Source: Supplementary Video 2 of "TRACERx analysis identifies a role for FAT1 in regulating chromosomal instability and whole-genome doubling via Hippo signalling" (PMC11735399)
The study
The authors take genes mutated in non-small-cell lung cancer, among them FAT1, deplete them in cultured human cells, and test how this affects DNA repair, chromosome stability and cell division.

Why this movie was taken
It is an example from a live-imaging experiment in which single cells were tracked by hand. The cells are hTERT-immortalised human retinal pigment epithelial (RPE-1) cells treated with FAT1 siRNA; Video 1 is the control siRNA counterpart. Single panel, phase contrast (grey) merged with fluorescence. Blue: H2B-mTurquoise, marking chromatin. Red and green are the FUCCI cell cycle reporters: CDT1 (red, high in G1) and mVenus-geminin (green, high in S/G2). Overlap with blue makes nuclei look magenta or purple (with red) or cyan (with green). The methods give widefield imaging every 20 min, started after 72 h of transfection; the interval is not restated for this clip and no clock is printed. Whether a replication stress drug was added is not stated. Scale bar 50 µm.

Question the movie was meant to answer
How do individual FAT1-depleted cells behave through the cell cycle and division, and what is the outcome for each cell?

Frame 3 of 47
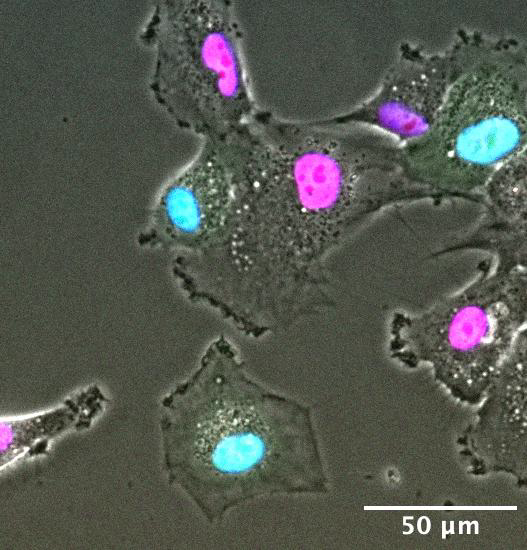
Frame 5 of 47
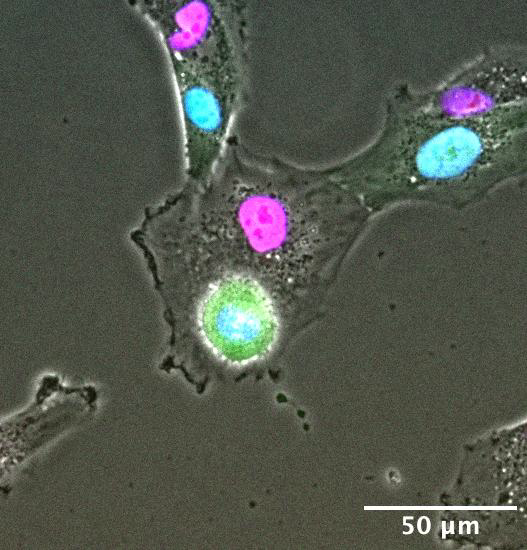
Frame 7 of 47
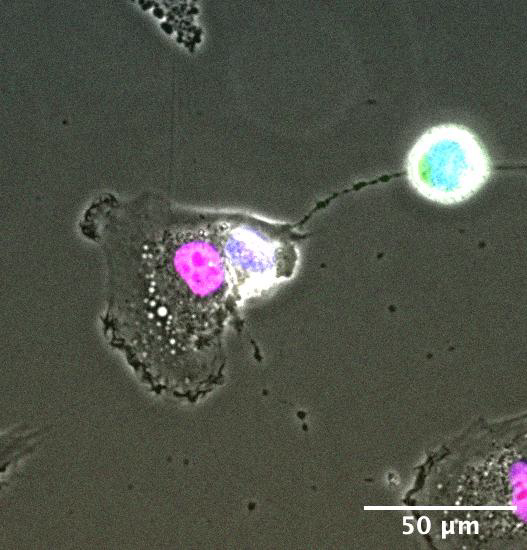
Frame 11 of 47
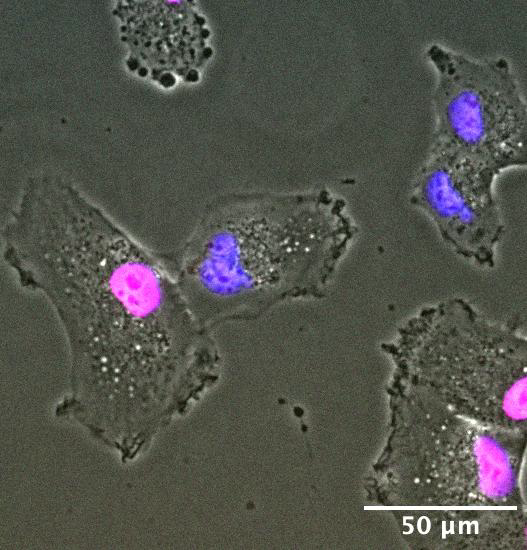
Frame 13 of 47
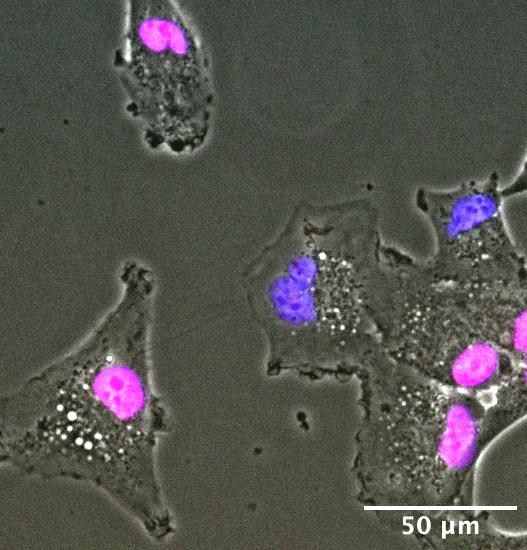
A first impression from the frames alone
Short mitosis ends with APC/C-type geminin loss but one nucleus. Seen: the cell is round and geminin-filled at frames 5-6. By frame 7 it has lost geminin and holds one irregular H2B mass, and no second chromatin mass is in the field. Known: geminin loss implies APC/C activity, and slippage usually follows long arrest. Inference: segregation or cytokinesis failed within about two intervals. A companion FAT1 clip labelled failed cytokinesis shows over twenty rounded frames before a multilobed nucleus, so FAT1-depleted cells may fail by more than one route. Frame 6 could hide an edge-on or collapsing anaphase.

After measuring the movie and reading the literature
A cell enters mitosis but does not divide
One FAT1-depleted cell rounds up, leaves mitosis after about the usual number of frames and ends with one misshapen nucleus that seems to keep all its chromatin, which is the failed division this movie was published to show.

What cannot be tested comes first: this clip has one plane, sparse frames and a saturated display, so it shows neither DNA content nor whether anaphase was attempted. The claim that this mitosis is short came out against the first reader.

The event itself is real, in 1 of 3 mitoses in this movie. A geminin-filled cell rounds up in frames 5 and 6 with condensed chromatin. One frame later geminin is gone and one H2B mass remains; by frame 8 the cell is flat around one lobed nucleus. The segmentation that finds both daughters of a neighbouring division finds no second nucleus here. The neighbour's nucleus does not grow, and the field edge is too far for one interval. The remaining nucleus has about 1.2 times its mother's area and displayed H2B, while each daughter of the neighbouring division has about half. This signal is not strictly conserved, so I read it only as 'about everything was kept'.

The cell spent two frames in mitosis. Of four dividing cells that I read by eye, three took two frames and one two to three: two cells here and two control cells at 20 min. Nuclei move further per frame here than in the control, so the clip's interval could be longer than 20 min; the comparison within the movie does not depend on that. Geminin loss fits ordinary APC/C activity (established knowledge).

Two FAT1 routes are not established. The Video 3 cell stays round for roughly 24 images, but it is one cell in a second mitosis after a deformed nucleus, an outcome the paper counts separately (Extended Data Fig. 8c).

The source paper presents this clip as failed cytokinesis, plots the rate in Fig. 6d with a single-nucleus outcome in its drawing, and reports rescue by YAP1 co-depletion. Extended Data Fig. 10g, cited with it, shows only knockdown blots. The nearest other paper, PMC9287415, found unchanged mitotic duration in failed divisions of the same line under BRAF V600E, but with furrow regression and two nuclei.

What is left is how this one cell failed. A bridged anaphase that collapsed between frames and an exit without segregation both fit. The lobed shape does not decide, because Video 5 shows lobed nuclei after chromatin has separated. The paper's 5-min timing data omit failed divisions. Fast z-stacks of H2B and tubulin would settle it. From a single cell, this is an ordinary example of a result already in the paper.

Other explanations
1) Exit without segregation (restitution or early slippage), about 35%. For: one H2B mass in frame 7, no furrow. Against: slippage usually follows long arrest (established knowledge); this cell exits when the 4 dividing cells do.
2) Furrow regression or two nuclei overlapping in z, about 15%. For: two unequal lobes in later frames (13-44). Against: no two masses in frames 7-8; bridge-driven regression took 4.6-12 h in PMC3343085.
3) Normal division with hidden or departed sister, under 5%. Against: H2B kept, neighbour nucleus unchanged, edge too far.
4) Mitotic bypass from G2, under 2%. Against: rounding and condensation seen.
5) 'Short mitosis' as a distinct FAT1 failure route: came out against. 2 frames is what 3 of 4 dividing cells show (the fourth 2-3). The Video 3 cell is round for roughly 24 distinct images (recording frames 631-826), but it is 1 cell in a second mitosis after nuclear deformation. One against one does not establish two routes.

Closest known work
Nearest opened, besides the source: PMC9287415 (passages). BRAF V600E in RPE-1 FUCCI cells gives cytokinesis failure and G1 tetraploids; mitotic duration is unaffected even in cells that failed. Same: line, reporter, unremarkable duration. Differs: BRAF, a furrow that forms and regresses, two nuclei. Left as new: only the single-nucleus end with no separated masses caught in 1 FAT1-depleted cell, a form Fig. 6d of the source already draws.
PMC11735399 (source, opened): this very event, counted as failed cytokinesis.
PMC3343085 (passages): chromatin bridges cause slow furrow regression, mostly binucleate, some mononucleate polyploid cells.
PMC7231051 (opened, only a fragment returned): topoisomerase II inhibition in MCPH1-depleted cells; nothing decisive read.
PMC4686863, PMC12316910 (not opened, abstract openings): non-disjunction with aborted cytokinesis; G2-damage bypass of mitosis.

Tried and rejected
Short mitosis: rejected against 4 dividing cells. Hidden sister: rejected by neighbour area, distance and H2B. Lobed nucleus as a sign of no anaphase: rejected, Video 5 shows lobes after separation. Automatic rounded-cell detector: failed its positive control (missed round frames 6 and 40 in the main movie) and picked up a round magenta non-mitotic control cell; its durations were not used. Nuclear step per frame was 9.8 µm here against 6.2 µm in control; this goes against a 20 min interval unless these cells are faster or the frame-to-frame matching differs, and is left unresolved. If the interval were longer the clock time would be longer, but the comparison with the 2 dividing cells inside this movie would stand.

